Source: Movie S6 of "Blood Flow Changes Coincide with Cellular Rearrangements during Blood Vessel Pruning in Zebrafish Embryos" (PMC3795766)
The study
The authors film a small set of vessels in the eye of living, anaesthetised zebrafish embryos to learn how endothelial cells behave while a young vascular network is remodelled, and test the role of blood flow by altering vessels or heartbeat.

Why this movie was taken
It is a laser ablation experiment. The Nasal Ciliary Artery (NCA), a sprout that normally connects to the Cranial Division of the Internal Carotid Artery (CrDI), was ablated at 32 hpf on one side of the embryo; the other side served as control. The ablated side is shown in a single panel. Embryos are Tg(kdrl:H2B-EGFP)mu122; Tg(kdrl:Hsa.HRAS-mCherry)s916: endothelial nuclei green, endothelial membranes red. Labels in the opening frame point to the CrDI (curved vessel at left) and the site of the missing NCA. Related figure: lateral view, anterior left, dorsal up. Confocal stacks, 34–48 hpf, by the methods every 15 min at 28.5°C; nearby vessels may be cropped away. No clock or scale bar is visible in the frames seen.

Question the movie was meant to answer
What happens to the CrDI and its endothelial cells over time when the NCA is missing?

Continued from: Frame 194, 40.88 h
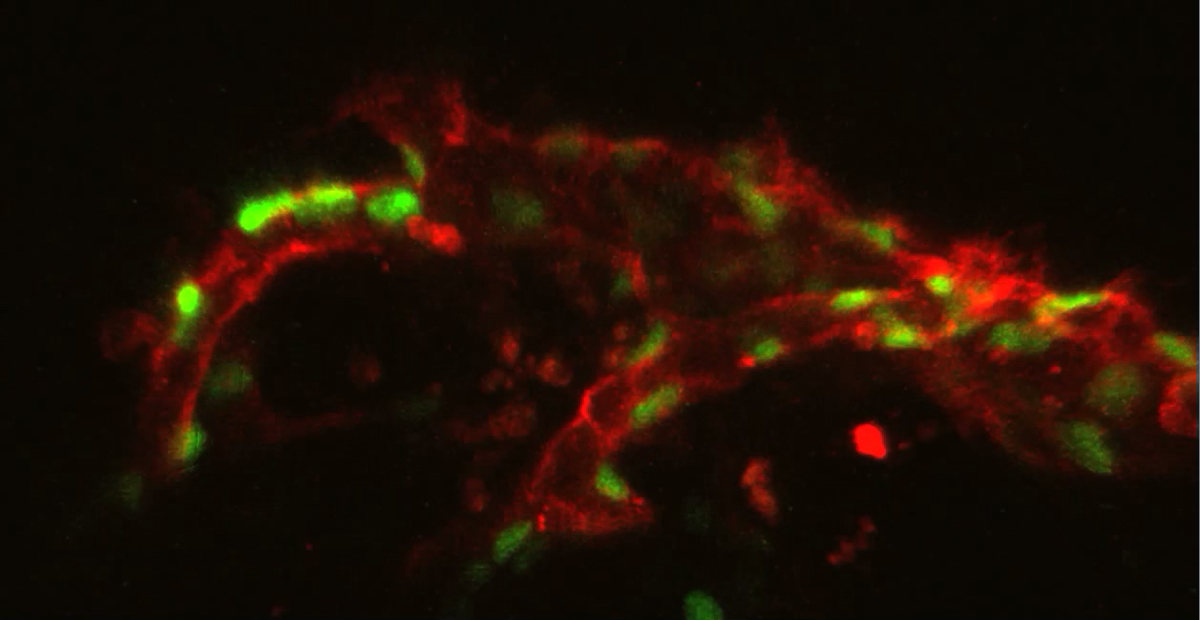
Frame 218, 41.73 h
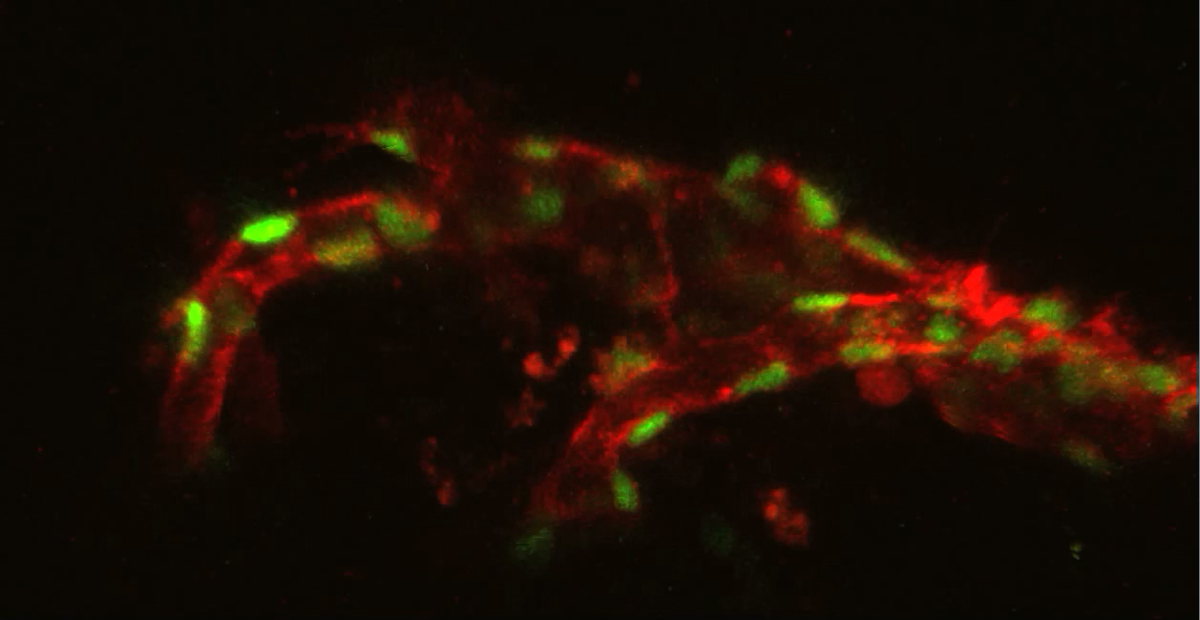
The CrDI still does not prune: nearly ten hours after ablation its walls remain apart around the arch, and its cells are spreading around the tube's circumference. The middle arch nucleus drops from the outer wall to the inner one, while the anterior nucleus stays on the outer wall. Sliding around the lumen would explain this, though rotation of the vessel could contribute. The limb lumen is less distinct and its lower nucleus fades. The strand beneath the arch and some ventral nuclei vanish at the same step, so a depth shift is likelier than collapse or departure, and regrowth of the NCA is weakened further.

The dorsal endothelial cell moves its nucleus away from the arch and extends thin processes anteriorly, so its apparent contact was transient or only projection. Further posteriorly, a dorsal filopodium-like projection appears then withdraws as nuclei flatten along the edge. The stub beneath lengthens into a thin strand reaching the dorsal membrane, probably renewed contact, although no lumen is visible.

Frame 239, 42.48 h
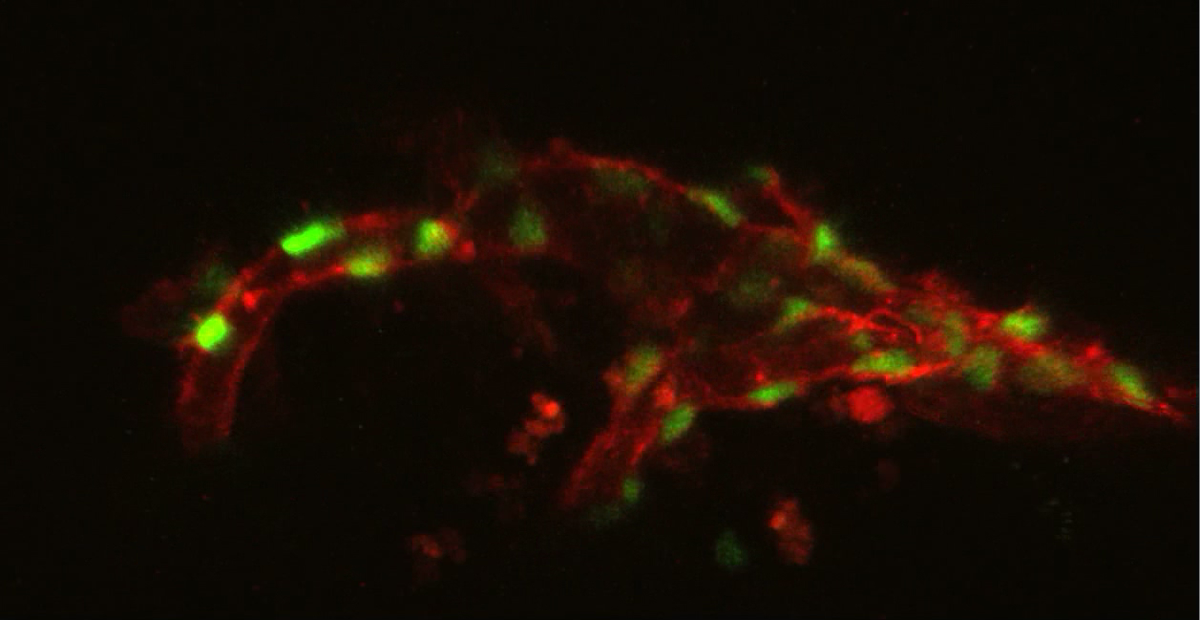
The CrDI still does not prune, but its arch slims: more than ten hours after ablation, both walls bracket a dim, probably open lumen, clearer again in the free limb, while the arch becomes about a fifth narrower over this interval and the limb does not. Mild constriction or cells stretching along the tube could do this, as could an oval tube turning. The clearer limb supports a depth change over collapse for its previous dimming. The anterior arch nucleus moves steadily posteriorly along the outer wall, further than its neighbours, so migration probably adds to a shared drift. The limb nucleus rounds into a compact, bright spot and stays that way; turning end-on or early mitosis could explain this, but it has not divided.

At the posterior junction, the bright membrane mass disperses and a membrane ring briefly encircles a dim space, then folds into a curved strand. Endothelial cells there may have opened and reshaped a small lumen, though a vessel cross-section shifting in depth would look similar.

The strand reaching the dorsal membrane disappears, so my renewed contact was transient or left the imaged depth. Dorsal membrane now runs down to the posterior arch, possibly a contact. The NCA has not regrown.

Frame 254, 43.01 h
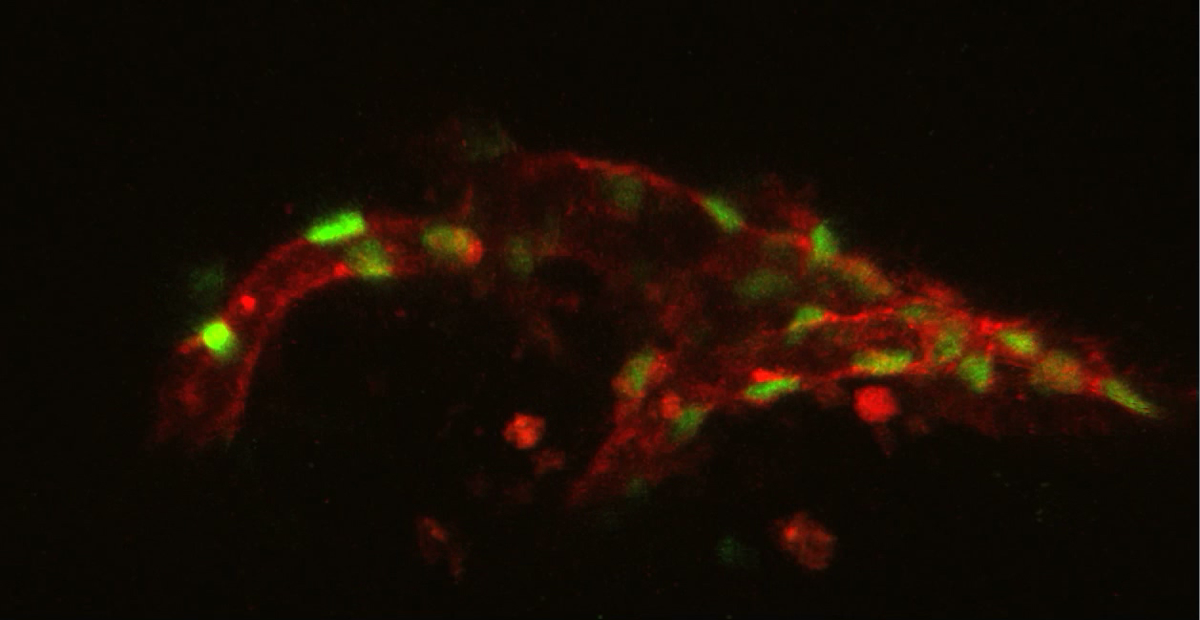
The CrDI still does not prune eleven hours after ablation, and its endothelial cells keep rearranging within the wall. The anterior arch nucleus advances posteriorly along the outer wall while the limb and middle nuclei barely shift along the vessel, so shared drift cannot explain it and active migration is likely. The middle nucleus spreads from the inner wall across the tube, while the posterior one elongates beside a bright mCherry-rich body. Membrane signal fills the lumen space, but the arch does not narrow and the lower limb looks wider, which suggests imaging through the tube's face rather than collapse.

The limb nucleus stays compact and undivided, making early mitosis less likely than an end-on view. The dorsal posterior projection and its nucleus disappear, by retraction or depth shift, and the curved junctional strand straightens. The possible dorsal contact with the arch fades, so it remains unproven. Beneath the arch, a lobed mCherry-rich body rounds up, consistent with a phagocyte. No NCA has regrown.

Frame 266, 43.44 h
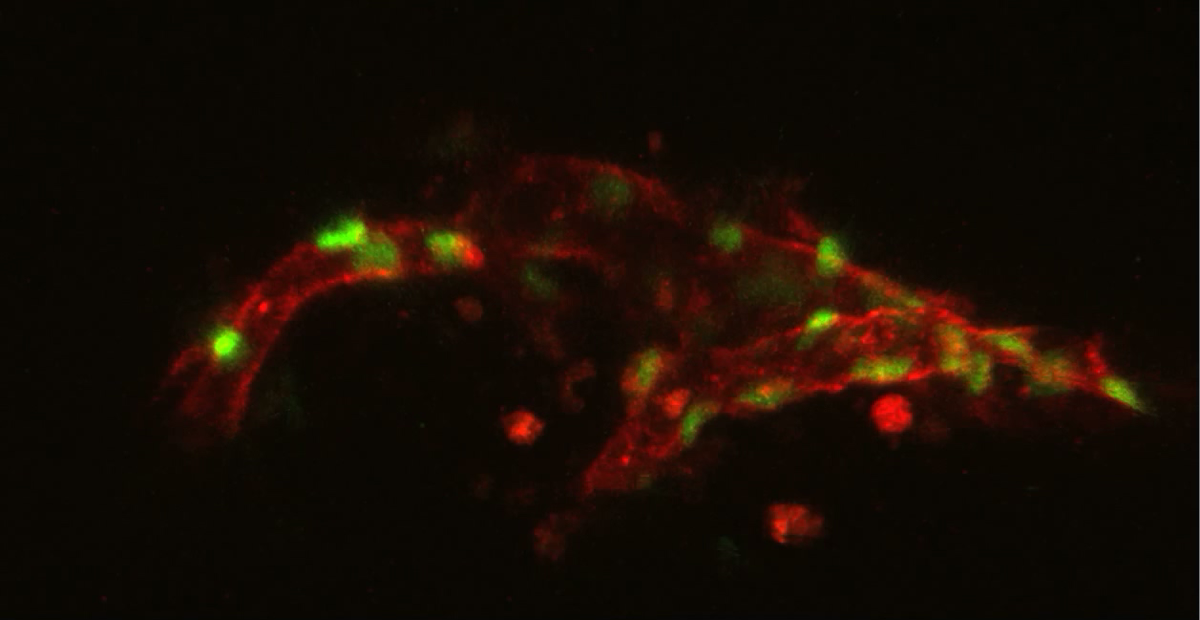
The CrDI still does not prune. Its walls again bracket a dim lumen from arch to free limb, which supports my view that the earlier filling was imaging through the tube's face. The anterior arch nucleus now overlaps the middle one but moves no farther than it or the limb nucleus, so its migration has paused or was partly drift. The posterior nucleus, more compact, keeps the mCherry-rich body at its side, suggesting a lasting association with an intact cell.

In the posterior network, endothelial membranes now line two long edges with nuclei along both and a dimmer, partly membrane-filled space between. The cells may be arranging into a tube, though a depth shift could also reveal this. The most posterior cell raises a short projection, and the ventral sheet gains a sharper, blunt edge. A thin strand appears just behind the arch, but with no lumen or clear junction it is not NCA regrowth. The body beneath the junction loses its tail and rounds up, as a phagocyte might.

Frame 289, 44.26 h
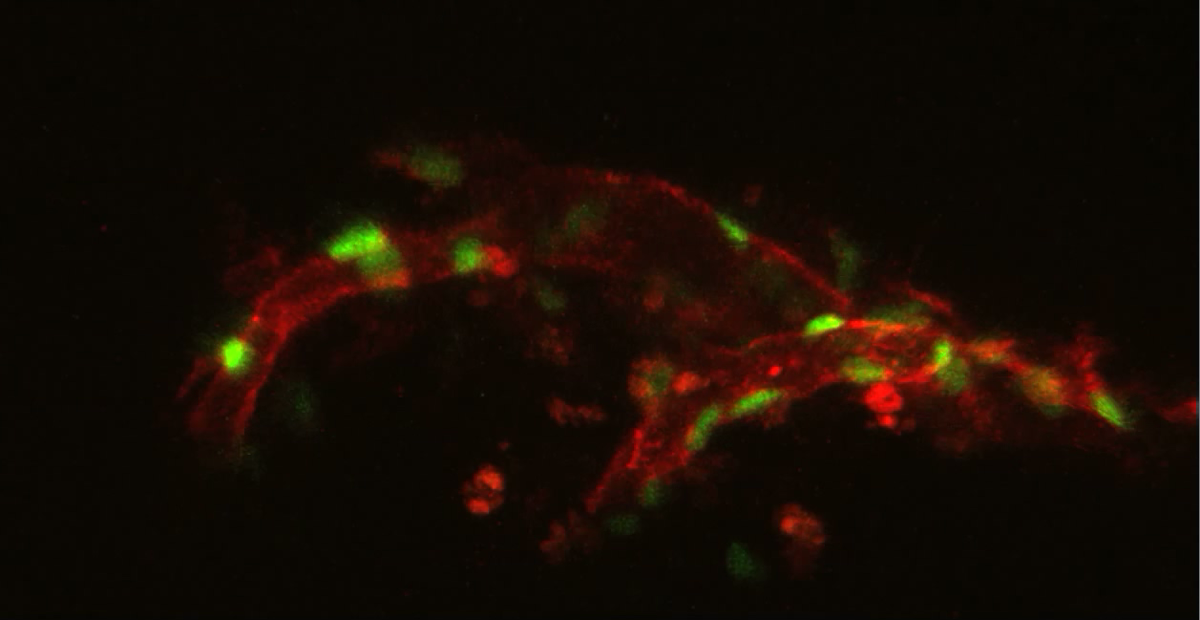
The CrDI still does not prune more than twelve hours after ablation: both walls persist, with a dim lumen clearest in the lower limb, and its nuclei mostly shift posteriorly together, so drift explains most of their movement. Its posterior arch, however, is now almost a third narrower than at 40 h, while the segment keeps its cells; this is slimming without the emptying that pruning would require. The posterior nucleus moves slightly farther than its neighbours, still accompanied by the mCherry-rich body and still intact.

The dorsal endothelium changes abruptly. Its angled, two-nucleus edge becomes one smooth arc reaching the posterior junction, with a flattened nucleus along it. The cells may have tightened a shared boundary, but one nucleus dims off the arc at the same step, so a depth shift could contribute. Another endothelial cell becomes clearer dorsal to the arch, with an anterior process.

The posterior network keeps its two nucleus-lined edges, supporting a tube-like arrangement, while the ventral sheet narrows to a taper. One free mCherry-rich body moves ventrally and anteriorly, against the drift, then becomes lobed, while the body beneath the junction breaks into smaller lobes. Motile phagocytes fit, though identity is unproven. The strand behind the arch fades, so NCA regrowth remains unsupported.

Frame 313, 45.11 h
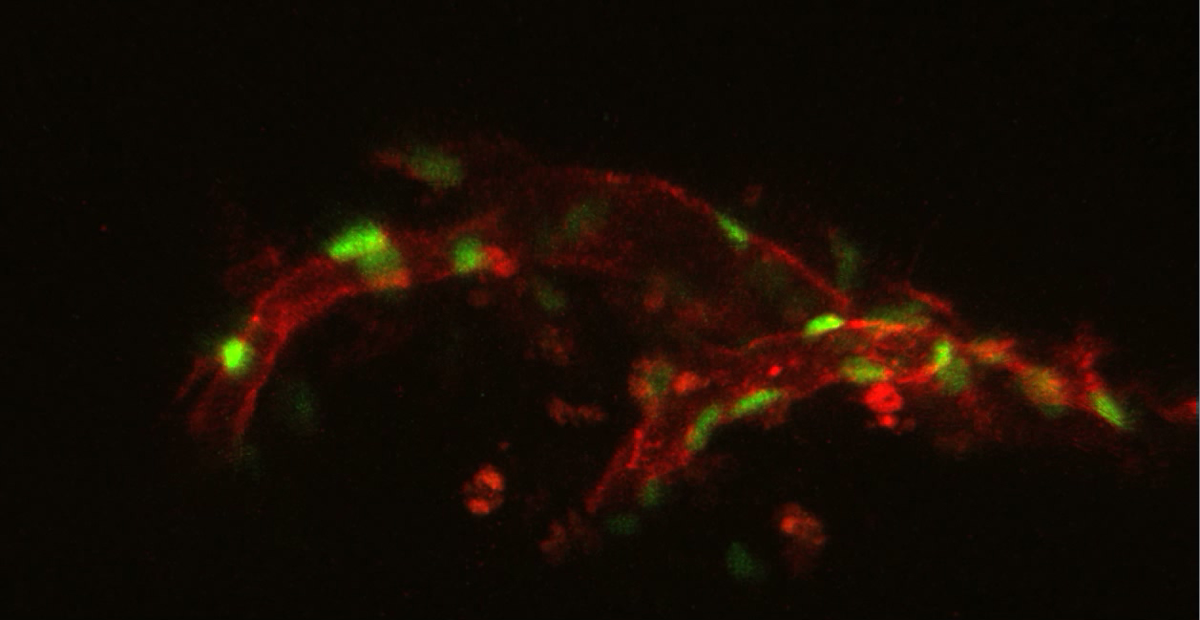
The system shows no visible change over this interval. The CrDI walls, the arch and limb nuclei, the smooth dorsal arc and the two-edged posterior network all keep the same positions and shapes. Even the lobed mCherry-rich bodies and fine endothelial projections, which changed between earlier acquisitions, stay fixed, and the shared drift stops. Living tissue would hardly pause so completely, so this is probably one held image rather than a quiet phase. It therefore adds no new evidence that the CrDI persists, and the frame-based ages may not match real developmental time here.

The last distinct image still stands. The CrDI remains a continuous tube with nuclei along its wall, and no vessel has visibly replaced the NCA. That fits the idea that, without the NCA connection, the CrDI keeps enough flow to stay open, but flow is unlabelled and the control side is not shown, so the mechanism remains an inference.

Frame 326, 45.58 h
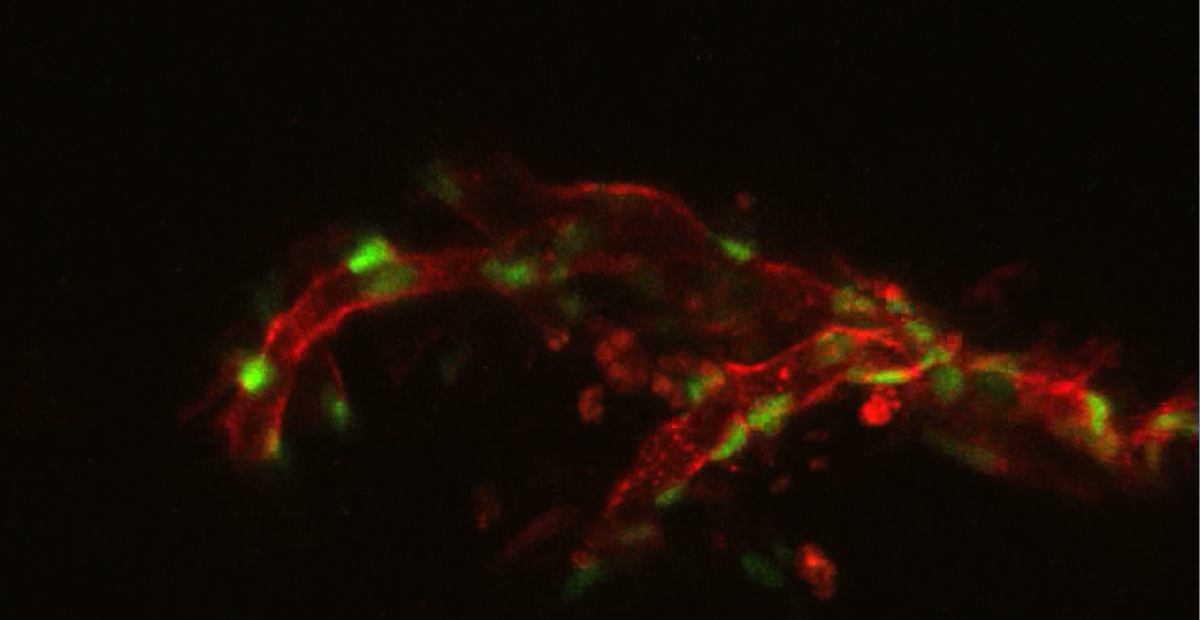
The CrDI still does not prune, and movement resumes throughout the tissue, supporting a held image before. Its walls clearly bracket a dim lumen around the arch. The lower limb fades at the first step, then returns with two walls and an open-looking end, fitting a depth shift rather than collapse. The posterior arch nucleus elongates and advances posteriorly well beyond its neighbours, so its cell is probably migrating along the wall. Its mCherry-rich companion is no longer beside it, so the association I called lasting was temporary.

The ventral endothelium broadens from a taper into a two-walled channel lined with nuclei, strengthening the tube interpretation; lumen expansion is plausible. Running from the probable PMBC over the eye, it could be the dorsal ciliary vein, which in other embryos extends forward to the CrDI to form the NCA (PMC5405983), here ending short of it. A membrane loop there gives way to puncta, which could be vesicles or a wall seen face-on. More mCherry-rich bodies cluster anterior to it, perhaps phagocytes.

A thin process with a nucleus appears beside the limb, but without a visible lumen it does not establish NCA regrowth.

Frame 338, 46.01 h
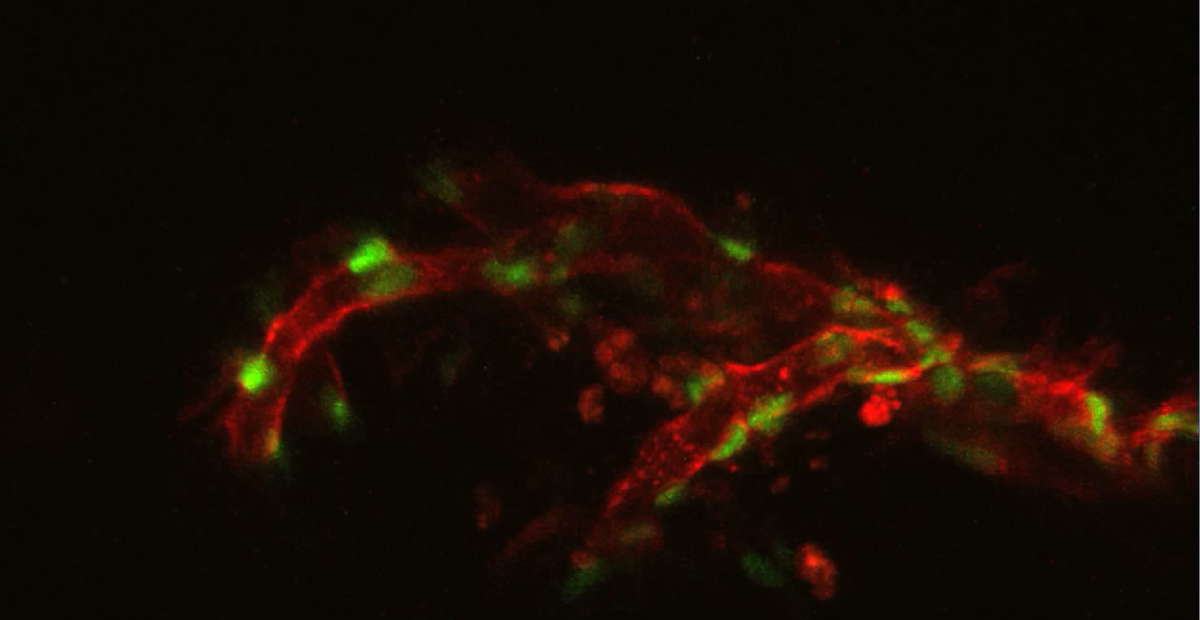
The system shows no visible change over this interval. Every CrDI nucleus, both CrDI walls, the ventral endothelial channel with its membrane puncta, and even the lobed mCherry-rich bodies keep the same shape and position. Those bodies changed between earlier acquisitions, so a simultaneous standstill again points to one held image, not to quiescent endothelium. The persistence of the CrDI here is therefore not a new observation.

The held image does refine one reading: the bright endothelial nuclei of the ventral channel lie mostly along its ventral wall, with fewer along the opposite one, so "lined with nuclei" overstated how evenly its cells are distributed. The mCherry-rich body beneath the junction is a cluster of small round lobes. That would suit a phagocyte loaded with endothelial debris or a cell breaking up, and a still image cannot separate these. No vessel visibly replaces the NCA.

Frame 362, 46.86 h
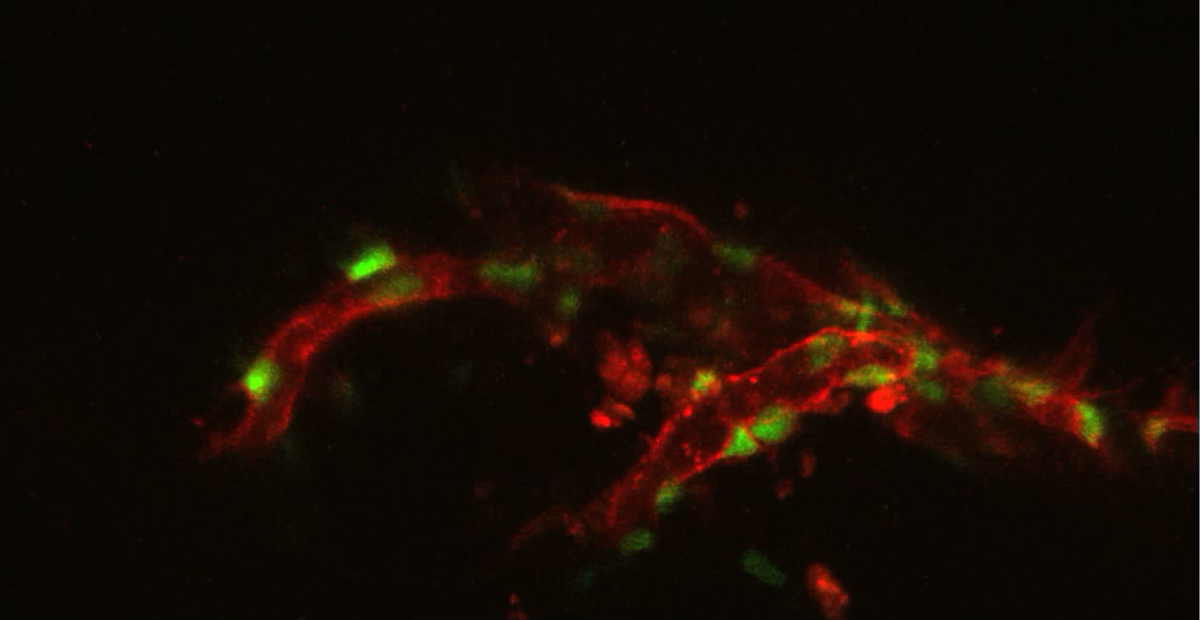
The ventral endothelial channel becomes a clearer tube: its diffuse puncta thin out until two sharp membrane walls enclose a dim space with a rounded posterior end. Lumen expansion is plausible, although imaging through the middle of the tube rather than its face could contribute. One ventral-wall nucleus turns triangular, perhaps deformed as its cell reshapes.

Beside the channel's dorsal wall, a histone-positive nucleus breaks into several small clumps next to bright membrane. By the next distinct image only one compact, mCherry-associated histone body remains nearby. This is the best hint so far of an endothelial cell dying or its debris being engulfed, but it lies outside the CrDI.

The CrDI still does not prune. Its lumen first looks clear, then fills with membrane signal while the lower limb tapers; earlier such filling reversed, so collapse cannot be assumed, and its arch and limb nuclei stay. The process beside the limb disappears and its nucleus fades, weakening any link to NCA regrowth. Posterior filopodia-like projections lengthen dorsally. The final images are again held.

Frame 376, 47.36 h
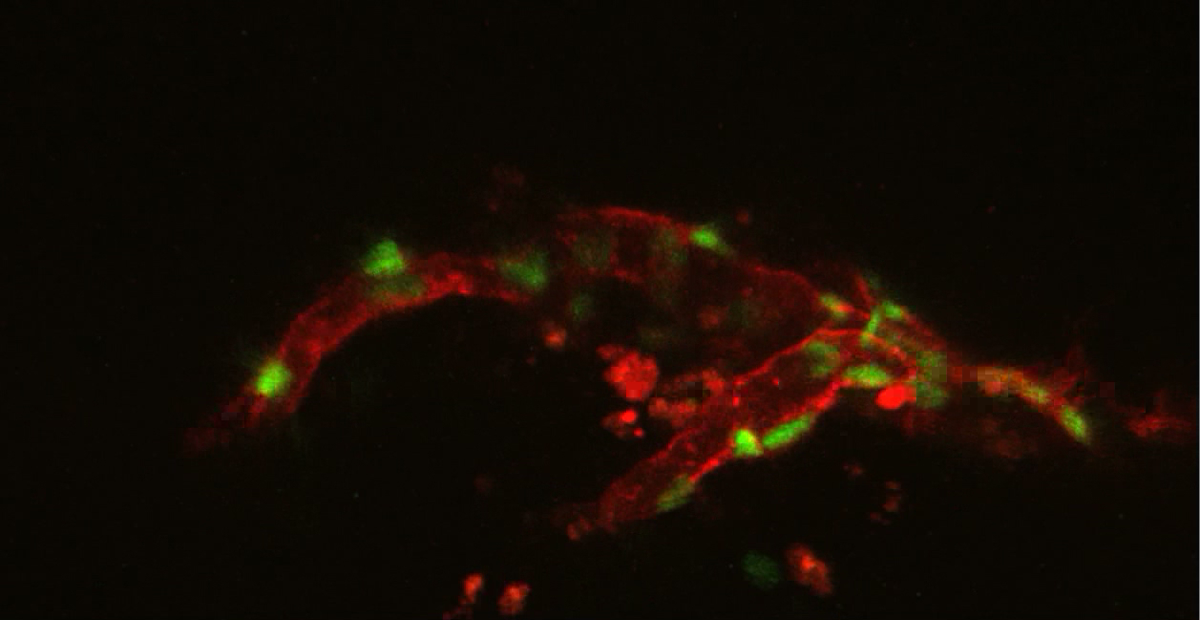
The CrDI still does not prune more than fifteen hours after ablation. Its arch keeps its width and all its nuclei, although membrane signal fills much of the lumen space and the lower limb fades. Similar changes reversed before, so a depth shift is likelier than late collapse.

The ventral channel's endothelial cells appear to be flattening into its wall: the oval nucleus on the ventral side lengthens along it and stays that way, while its triangular neighbour becomes more compact. Stretching by a widening lumen is plausible, but rotation would look similar.

The histone-positive body by the channel's dorsal wall disappears at the first step, leaving mCherry-rich granules. Engulfed debris could do this, since EGFP dims in acidic phagosomes while mCherry persists, but loss from the imaged depth remains possible. Nearby, a compact mCherry-rich body breaks into smaller pieces, and another pair gathers ventrally, probably phagocytes or debris.

Posterior filopodia-like projections become indistinct, perhaps retracting. No NCA has visibly regrown.

